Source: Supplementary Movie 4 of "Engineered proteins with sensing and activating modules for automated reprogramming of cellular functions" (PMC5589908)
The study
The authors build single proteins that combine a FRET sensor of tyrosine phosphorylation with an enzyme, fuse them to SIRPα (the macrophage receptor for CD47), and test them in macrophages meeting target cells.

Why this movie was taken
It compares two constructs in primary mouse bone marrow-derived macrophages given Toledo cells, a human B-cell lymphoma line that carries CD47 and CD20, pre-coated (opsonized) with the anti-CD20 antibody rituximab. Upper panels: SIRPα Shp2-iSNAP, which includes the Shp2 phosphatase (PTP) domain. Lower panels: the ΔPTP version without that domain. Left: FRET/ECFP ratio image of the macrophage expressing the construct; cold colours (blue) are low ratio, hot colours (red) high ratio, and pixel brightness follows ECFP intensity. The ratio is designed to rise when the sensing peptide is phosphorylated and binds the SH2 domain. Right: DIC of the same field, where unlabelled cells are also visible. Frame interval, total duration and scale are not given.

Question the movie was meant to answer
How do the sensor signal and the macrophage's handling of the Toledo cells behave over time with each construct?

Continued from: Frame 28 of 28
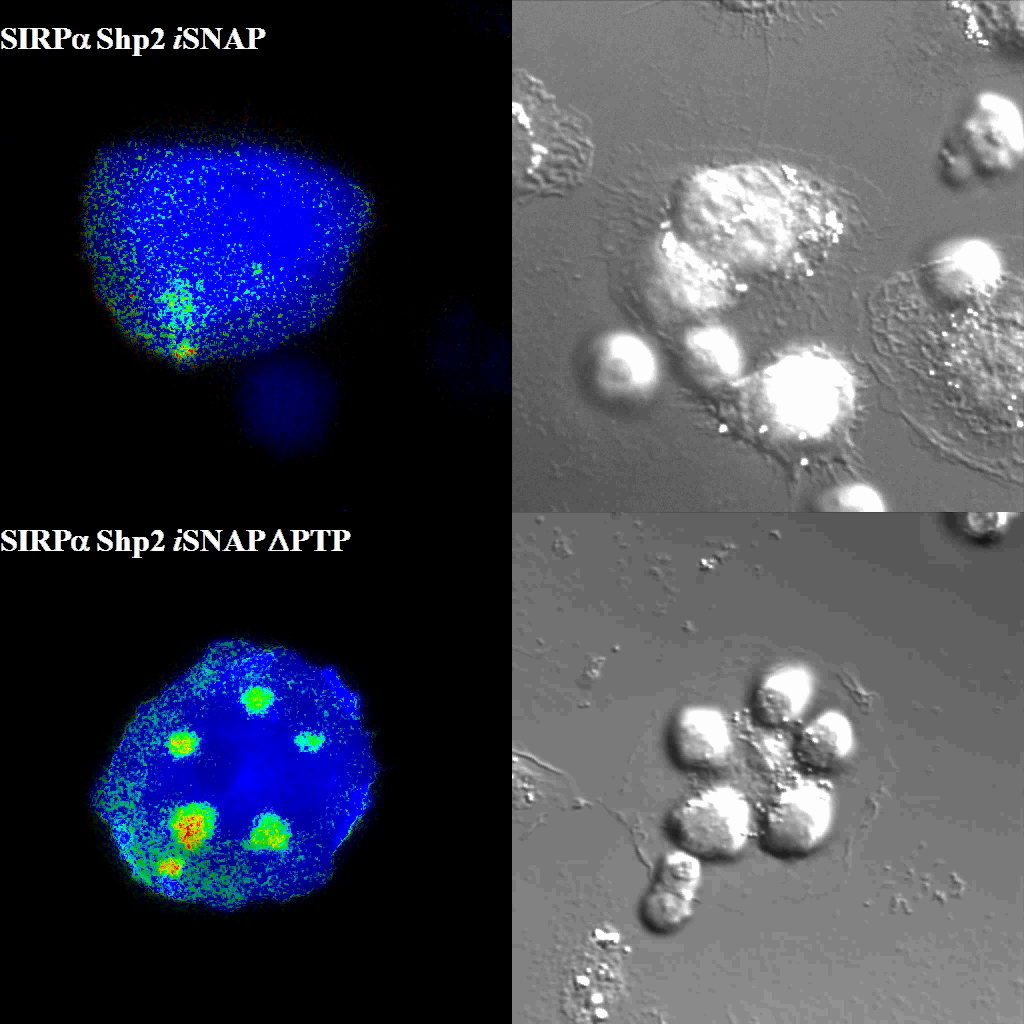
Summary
Rituximab should engage macrophage Fcγ receptors and promote engulfment, while CD47 binding to SIRPα restrains it. The SIRPα fusion reports tyrosine phosphorylation; in the full construct this should also release Shp2 phosphatase. Until frame 6, both macrophages ruffle and survey with low body ratios. Round cells, probably Toledo, appear at frame 7. The ΔPTP macrophage shows a first hint of contact signal at frame 8 and clear patches by frames 9–10, holds five patch-bearing targets by frame 13, and still carries them outside at frame 28. A sixth, already elongated, arrives at frame 21, signals by frame 22 and ends two-lobed.

Targets reach the full-construct macrophage at frame 11. Contact patches appear at frames 12–13; the first target flattens into the cell at frame 14, the second over frames 17–20, and their patches fade over frames 21–24. New contacts at frames 27–28 signal again. Phosphorylation thus accompanies binding in both cells, but only the full-construct cell apparently completes uptake. Native Shp1 and Shp2 serve SIRPα's restraint, so a tethered Shp2 domain that favours uptake must act differently. The authors describe iSNAPs as rewiring inhibitory SIRPα signalling toward activation (PMC9115687); how that would let Fcγ receptor-driven actin close around the target is not shown here.

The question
Partly answered. Both sensors rise locally at target contacts, so the phosphatase domain is not needed for the response and does not abolish it (frames 10 and 13). With the full construct, signals are transient and accompany two apparent uptakes (frames 14–24), then new contacts signal (frames 27–28). In the paper's Supplementary Movie 3, the same construct's patch at one opsonized red cell likewise fades as that red cell loses its refractile profile. With ΔPTP, patches persist on five targets that stay raised and refractile (frames 13–28). This fits phosphatase activity favouring engulfment. However, there is one macrophage per construct, target number and arrival differ, DIC cannot prove phagosome closure, and the movie cannot separate CD47 from Fcγ receptor input. It does not show what dephosphorylates the sensor.

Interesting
First, the ΔPTP macrophage gathers bound targets around its granule-rich centre (frames 10–20) without engulfing them; the contacts that began at the margin move well inward, while the one beside the granules hardly shifts. Binding and inward transport may be separable from cup closure. The movement is clear; the mechanism is a guess. Actin and myosin imaging, with myosin inhibition, would test it.

Second, contact patches differ persistently within the ΔPTP cell: one target stays weak while another stays strong (frames 13–28). Targets may differ in CD47, bound rituximab or contact area. I am fairly sure of the difference, not its cause. Targets sorted for CD47 or given graded antibody doses, with labelled membranes, would test this.

Third, target cells change shape: an unattached cell is two-lobed at frame 12, a bound one becomes two-lobed at frame 17 and rounds up again, and the sixth does so near a strong contact (frames 24–28). Spontaneous protrusions that gather rituximab are known on Ramos B cells, and macrophages nibble rituximab-rich membrane from them; uneven antibody may impair whole-cell engulfment (PMC3022012). Such target behaviour, rather than macrophage squeezing, could explain these shapes and might contribute to stalled uptake. Confidence is low. Dye-labelled target membrane, labelled rituximab, a death marker and a DNA stain would test this.

